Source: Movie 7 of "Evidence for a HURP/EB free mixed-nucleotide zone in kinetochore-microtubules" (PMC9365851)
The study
The authors use live imaging, purified proteins and modelling to study where the microtubule-binding protein HURP sits on kinetochore-fibres, the microtubule bundles attached to kinetochores, as sister kinetochores oscillate along the spindle axis in metaphase.

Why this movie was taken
To view HURP together with a marker of growing microtubule ends, and to extract intensity line profiles. It shows a live metaphase human hTERT-RPE1 cell with no drug treatment mentioned. Green: endogenously tagged EGFP-HURP. Magenta: overexpressed EB3-tdTomato (labelled EB3-Tomato), an end-binding protein used to mark the GTP-tubulin cap. Yellow: HaloTag-CENP-A, marking kinetochores. The first frame is one three-colour panel; the last has two panels, HURP with CENP-A (left) and HURP with EB3 (right), so the sequence is probably shown more than once. Spinning-disk microscopy, single plane or three planes 0.5 µm apart (not specified for this movie), every 2 s; the printed clock reads 0 at first and 2 min at last. Scale bar 5 µm.

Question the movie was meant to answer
How are HURP and EB3 distributed relative to the kinetochores and to each other, and does this change as kinetochores move?

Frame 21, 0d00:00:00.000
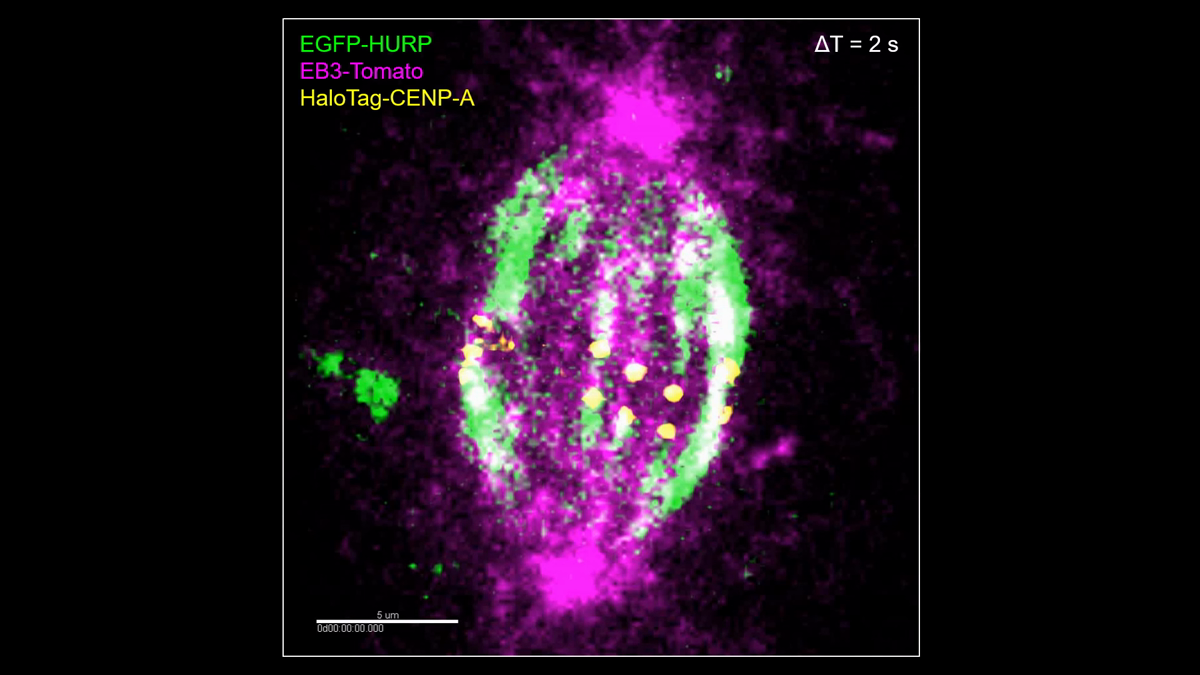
A human RPE1 cell holds its chromosomes in metaphase on a bipolar spindle. Each sister kinetochore, marked by CENP-A, binds the plus ends of a k-fibre that runs toward its pole. As sister pairs oscillate, the leading sister's k-fibre shortens at its plus ends and the trailing sister's lengthens. EB3 recognises the GTP-like lattice at growing ends, so it should enrich at kinetochores whose fibres are polymerising. HURP binds the k-fibre lattice, and the movie tests whether its position follows the EB3-marked caps or shifts as kinetochores move.

The spindle is bioriented: several CENP-A pairs lie near the equator, aligned roughly along the pole-to-pole axis, with sisters about 1.3–1.7 µm apart, consistent with centromeres under tension. HURP coats the k-fibres on the chromosome side in both half-spindles and fades before the poles. EB3 instead concentrates at both poles, where many microtubules are nucleated, and also spreads through the spindle.

The two proteins overlap on only some stretches. At the left edge, the lower fibre carries both near its kinetochore, while the upper fibre is mostly HURP alone. The lower fibre is possibly growing and the upper one shrinking, but a single frame cannot show direction.

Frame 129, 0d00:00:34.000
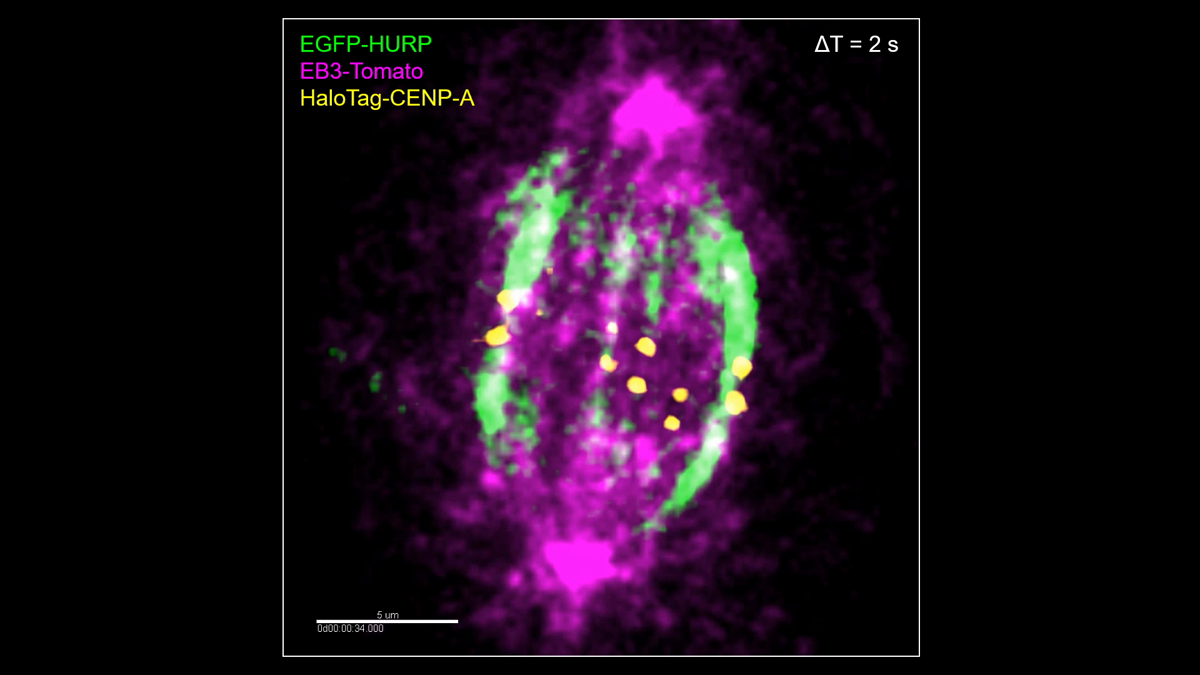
The two leftmost central pairs start moving toward the upper pole, in each case because the lower sister backs away first. That sister probably led until then, because HURP sits directly beneath it at the start; its fibre now probably grows. Sister separation falls within about 18 s, from about 1.75 to 0.9 µm and from 1.6 to 1.0 µm, before the upper sisters follow. Centromere tension probably drops, although focus shifts could contribute. The rightmost central pair is out of step: it descends about 0.6 µm and stretches to about 1.65 µm, then its lower, leading sister turns near 0:20 and separation falls to about 1.0 µm.

The left-edge pair moves roughly 0.6 µm toward the upper pole, while the spindle itself hardly drifts. Its upper sister leads, probably on a shrinking k-fibre, and HURP stays up against it. On the trailing side HURP mostly recedes, leaving a short HURP-poor stretch with patchy EB3. New lattice probably does not bind HURP at once.

EB3 gathers at the rightmost pair's lower sister from about 0:18 to 0:30, as that sister reverses, which fits renewed growth there. Farther along the fibres the overlap flickers and also marks the leading left fibre, so overlap away from kinetochores does not reveal growth direction.

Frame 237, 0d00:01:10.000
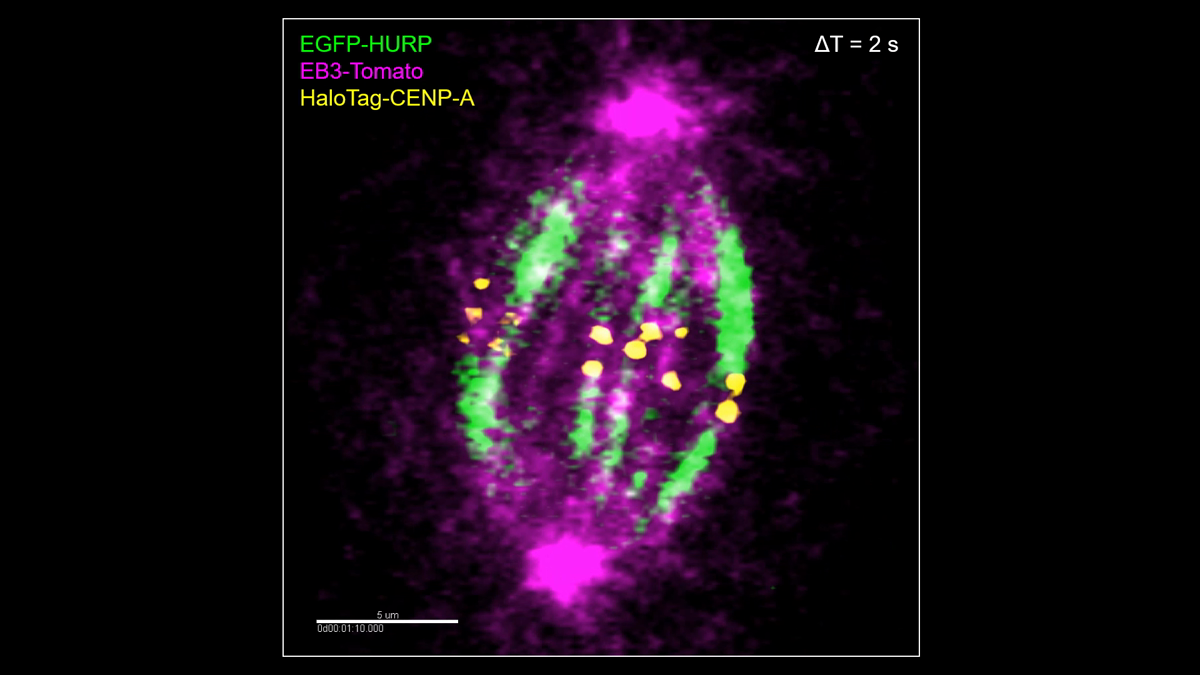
Sister pairs reverse at different times, so the oscillations are not coordinated across the spindle. The leftmost central pair moves toward the upper pole until about 46 s. Its upper, leading sister then turns back while the lower one keeps coming, and sister separation falls from about 1.5 to 0.8 µm by 60 s. Both then head toward the lower pole and separation recovers to about 1.2 µm. This supports the former leader switching to growth first, relaxing the centromere before its sister begins to pull. The next pair repeats this later, while the rightmost central pair keeps climbing and stretches to about 1.7 µm.

HURP's gap changes sides with direction. Around reversal it lies far behind the leftmost pair's lower kinetochore, then closer once that sister leads, while its upper fibre becomes HURP-poor. The left-edge pair shows a similar swap before leaving focus. HURP probably binds older lattice that shortening brings to the kinetochore, and lags behind new lattice. The right-edge pair is an exception: from about 0:34 to 0:56 it drifts roughly 0.5 µm toward the lower pole, yet HURP stays against its upper, trailing sister and a gap opens under the leading one.

EB3 flickers but changes sides too. It favours the climbing second pair's lower, trailing sister, then the upper sisters of the two leftmost pairs from about 0:50–1:00 onward, as those sisters stop leading.

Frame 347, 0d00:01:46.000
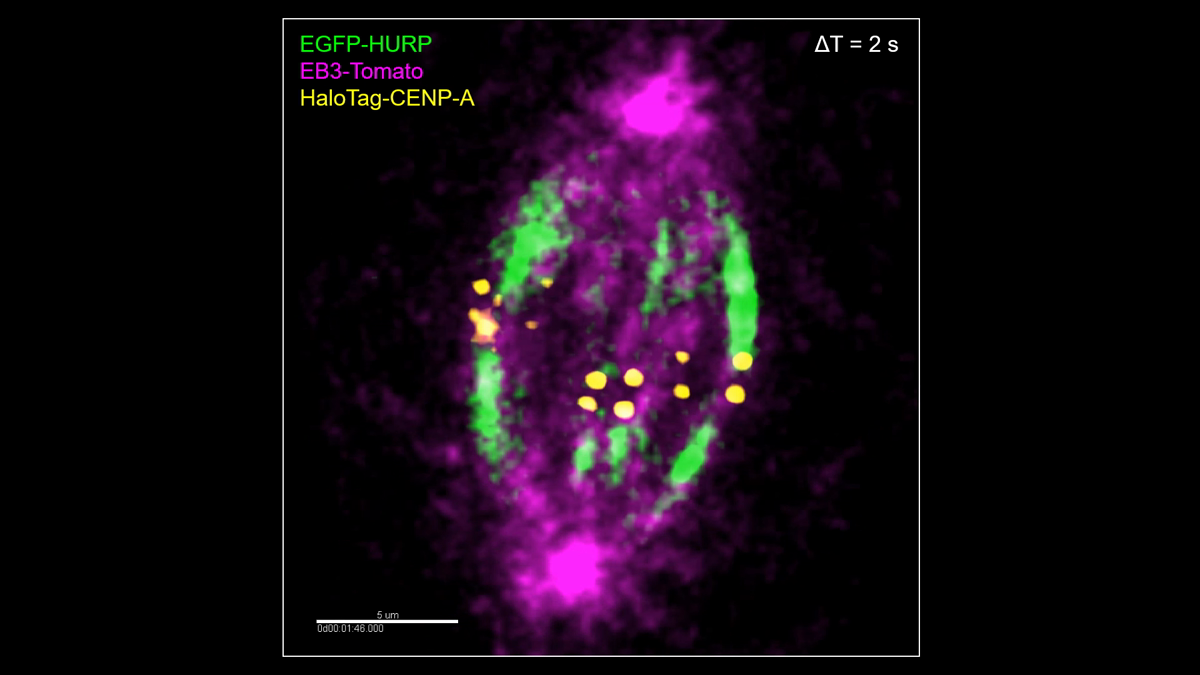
The two leftmost central pairs travel about 2 µm toward the lower pole, then their leading lower sisters begin to reverse, one about 6 s after the other. Both centromeres stretch to 1.6–1.7 µm. In the leftmost pair, separation then falls to about 0.8 µm as the lower sister turns back. The rightmost central pair does the opposite: its upper leader stalls and its separation halves before it descends. Leader-first switching thus recurs at both ends of the oscillation.

HURP stays on older lattice. It abuts the lower kinetochores while those fibres shorten, and its stripes become shorter; when the leftmost lower sister retreats, a gap opens within about 12 s. Above, HURP stays behind as kinetochores descend. The right-edge pair now fits when it climbs, until about 1:20, with HURP against its upper leader; it then slips back about 0.4 µm before climbing again.

EB3 is clearest in this interval. Through most of the descent it stays at the upper, trailing sisters of both pairs, where there is little HURP, and hardly marks the second pair's leader. It then appears at the lower sisters, from about 1:36 in the leftmost pair and 1:44 in the second, as each stalls and turns. This fits growth passing from one sister's fibre to the other's, though the signal flickers between frames.

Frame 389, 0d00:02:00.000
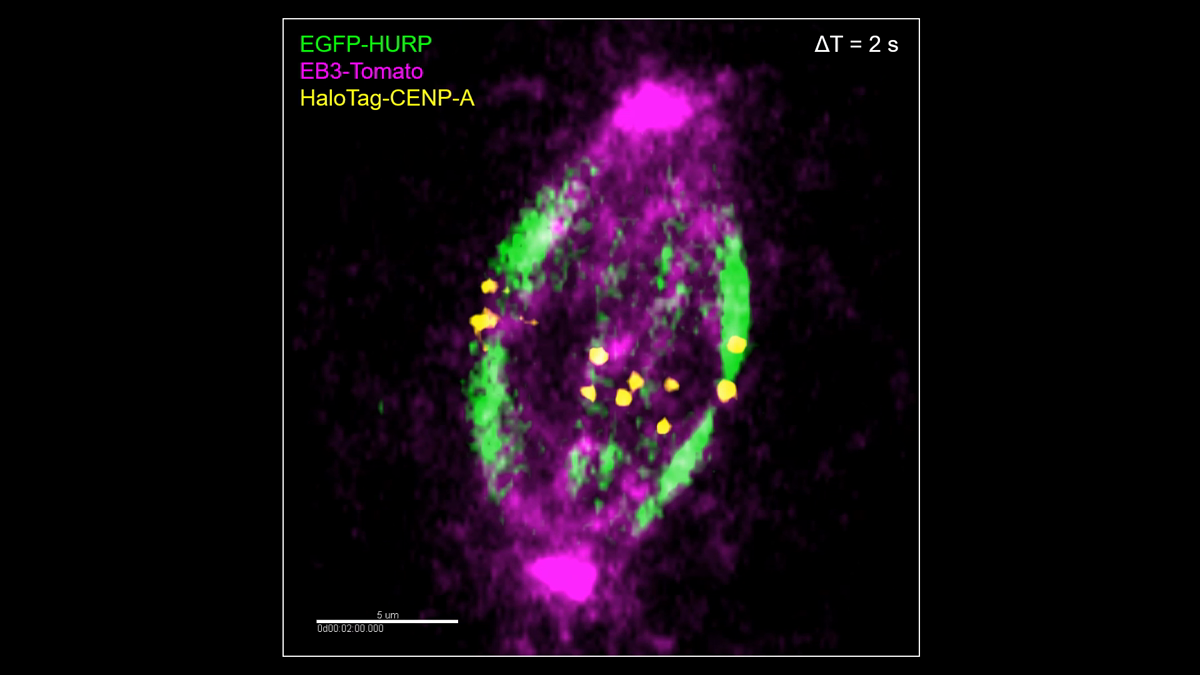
The leftmost central pair completes its reversal: its lower sister backed away first, and its upper sister now accelerates toward the upper pole, restoring separation from about 0.9 to 1.4 µm. The next pair is a step behind. Its lower sister retreats while the upper barely moves, so separation falls from about 1.2 to 0.7 µm. The rightmost central pair meanwhile travels about 1 µm toward the lower pole and stretches to 1.5 µm, again showing unsynchronised oscillations.

Below the two retreating lower sisters, the HURP-free stretch widens to roughly 1.5–2 µm, consistent with new lattice being inserted at kinetochores faster than HURP occupies it. The HURP edge also recedes poleward by about 0.5 µm, through flux of the lattice or loss of HURP at the edge. EB3 marks the second pair's lower sister for most of 1:46–1:54, ending as a streak in the HURP-free stretch beneath it, and also favours the rightmost pair's upper, trailing sister; both fit growth there. At 2:00 an EB3 patch lies between the two leftmost pairs and cannot be assigned to either.

At the right edge, the trailing sister nearly stalls and its HURP gap narrows, so HURP probably loads onto lattice as it ages. HURP also reaches past the leading sister, possibly on a bridging or overlapping fibre.

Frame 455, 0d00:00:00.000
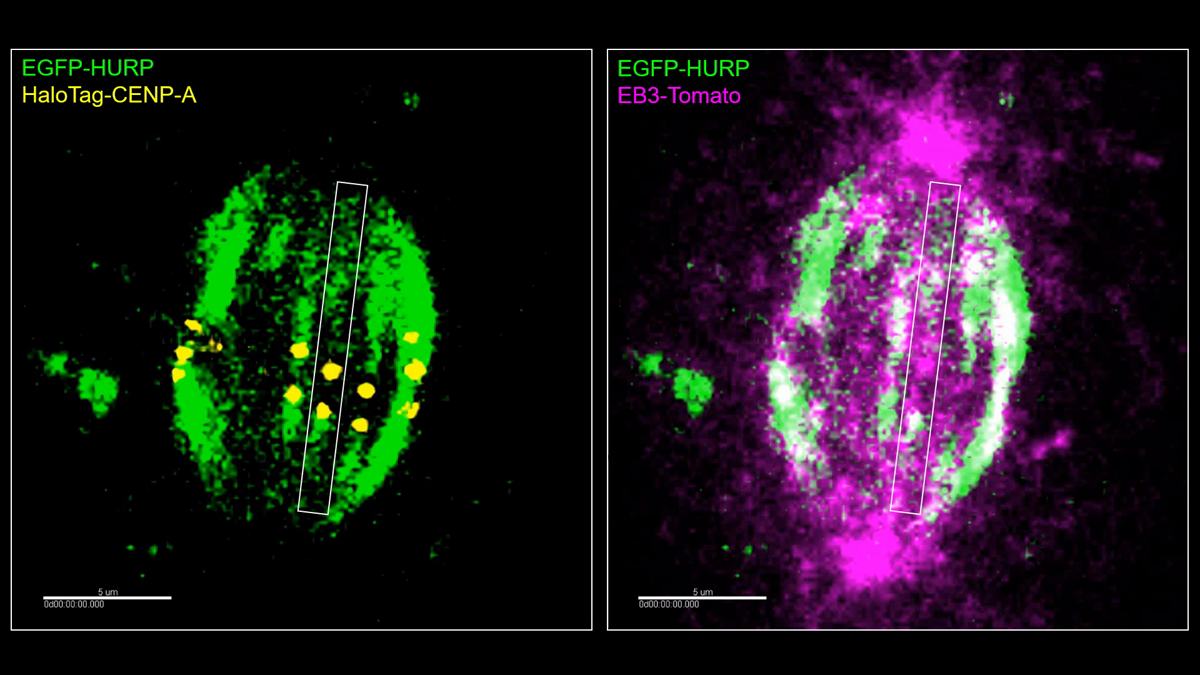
The cell has not advanced: the recording returns to time zero and is held there, so the apparent changes in HURP since 2:00 are not protein loading or loss; display differences also make fibre width and brightness unsafe to compare.

The profile region runs nearly pole to pole through the second central sister pair, whose kinetochores lie about 1.6 µm apart, consistent with a tense centromere. With CENP-A separated from EB3, an asymmetry emerges. At the upper sister, EB3 forms a patch with little HURP, and only sparse HURP continues poleward. Just beneath the lower sister, HURP forms a compact spot that also carries EB3. HURP-poor, EB3-positive lattice at the upper kinetochore would fit a growing, trailing fibre. The EB3 below is ambiguous, but could mark growth starting there, since this lower sister soon moves first.

Along the outer fibres, EB3 and HURP overlap extensively far from kinetochores, probably because neighbouring microtubules grow within or beside the same bundles.

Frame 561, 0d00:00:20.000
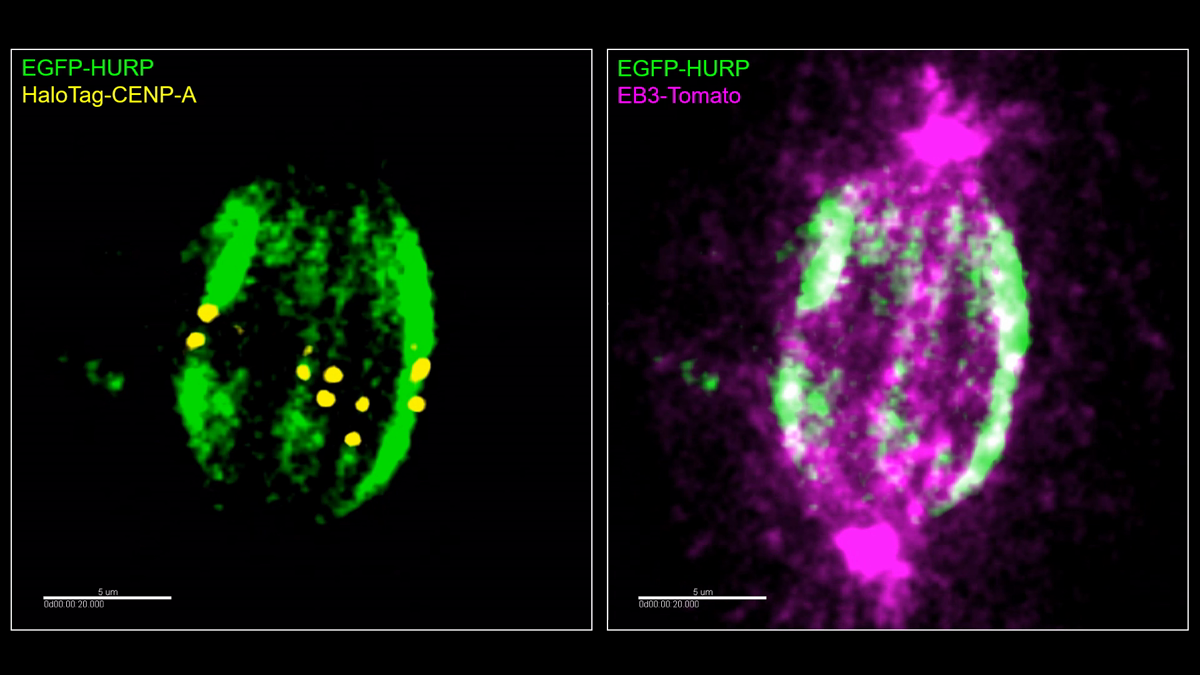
The replay returns to the first 20 s, and the lower k-fibres of the two leftmost central pairs switch toward growth. Both lower sisters start backing away within about 8 s while their partners barely move, so separations fall by about 18 s from about 1.8 to 0.9 µm and 1.6 to 1.0 µm; focus loss at the leftmost upper sister makes the first value less certain. The rightmost central pair instead descends about 0.6 µm, stretching from about 1.4 to 1.65 µm before its lower leader stalls.

HURP stays behind beneath the retreating sisters. The compact spot does not follow its kinetochore, and up to about a micrometre of HURP-poor fibre opens there, as also happens under the left-edge lower sister. With CENP-A shown separately, EB3 can be seen without HURP beside that left-edge kinetochore at about 2 s, and under the second pair's lower sister at about 10–14 s. This supports newly grown lattice lacking HURP, though both patches are transient.

At the second pair's upper sister EB3 persists until about 18 s and then fades. That sister only creeps about 0.2 µm toward the lower pole meanwhile, so growth there is slow or merely balances poleward flux; losing the EB3 probably readies this fibre to shorten.

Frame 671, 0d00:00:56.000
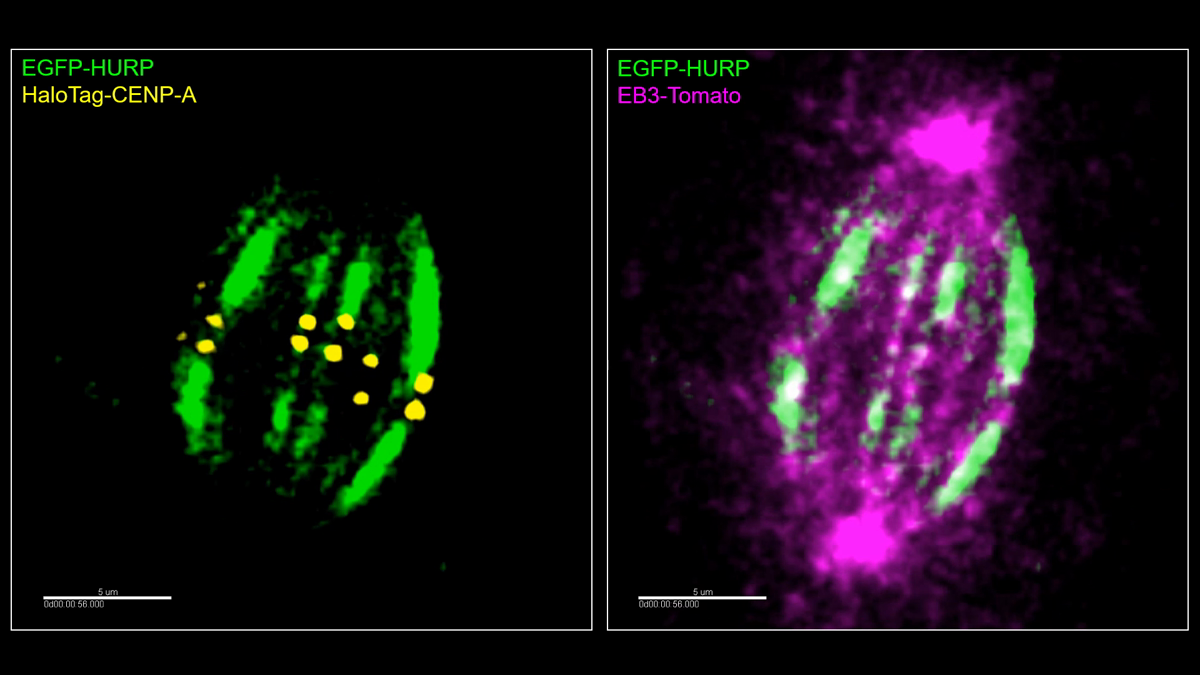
The three central pairs now run toward the upper pole together by about 1–2 µm, although each switched at its own time. The second pair accelerates once its upper sister starts pulling, stretching from about 1.0 to 1.7 µm. The rightmost pair's lower sister reverses first, relaxing its centromere to about 1 µm before its partner follows. The leftmost pair has already turned: its upper leader stalls around 44–50 s while the lower keeps coming, reducing separation to 0.9 µm.

HURP fits lattice age best in the second pair, meeting the leading upper kinetochore but lying about 2 µm behind the trailing one. The leftmost pair complicates this: at about 38–50 s a thin stripe with HURP and EB3 reaches its trailing sister, before a similar gap appears. That may be a neighbouring or bridging fibre rather than fresh loading on new k-fibre lattice.

EB3 favours the lower, trailing sisters during this climb: the rightmost pair's at about 20–30 s and 50 s, and the second pair's at about 40–50 s, as expected of growing fibres. The left-edge pair has been descending since about 34 s, and EB3 lies above its upper, now trailing sister at about 50 s, consistent with growth there.

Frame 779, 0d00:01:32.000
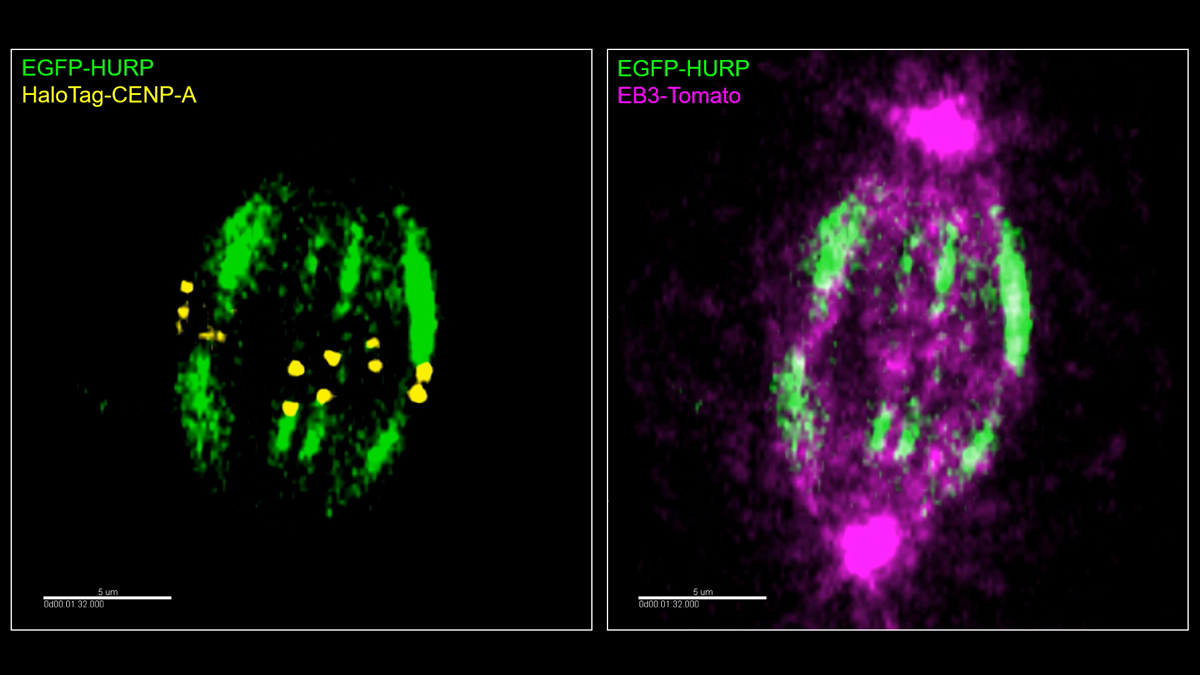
In the replay, the two leftmost central pairs reverse and run toward the lower pole. The leftmost pair's lower sister pulls away first, restoring separation from about 0.7 to 1.4 µm by 1:14. In the second pair, the upper leader backs up while the lower sister barely moves, shrinking separation to about 0.8 µm before both descend and stretch to 1.5 µm. The rightmost central pair keeps climbing, then compresses to about 0.9 µm as its upper sister stalls.

EB3 supplies clear evidence for growth here: from about 1:00 to 1:32, EB3 with little HURP sits at or just poleward of the trailing upper kinetochores in nearly every frame, brightest around 1:14–1:22. These fibres are probably polymerising there, because their HURP stripes stay behind, leaving HURP-poor stretches of roughly 2–3 µm. Below, the advancing lower kinetochores close their gaps and meet HURP, which fits shortening into older lattice. Under the second pair a thin HURP stripe already reaches up toward the lower sister at about 1:08–1:16, before that sister has descended far, so some HURP probably also loads onto ageing lattice.

EB3 still isn't decisive frame by frame: around 1:08 it also overlaps HURP beneath the leftmost pair's leading sister, perhaps on neighbouring microtubules.

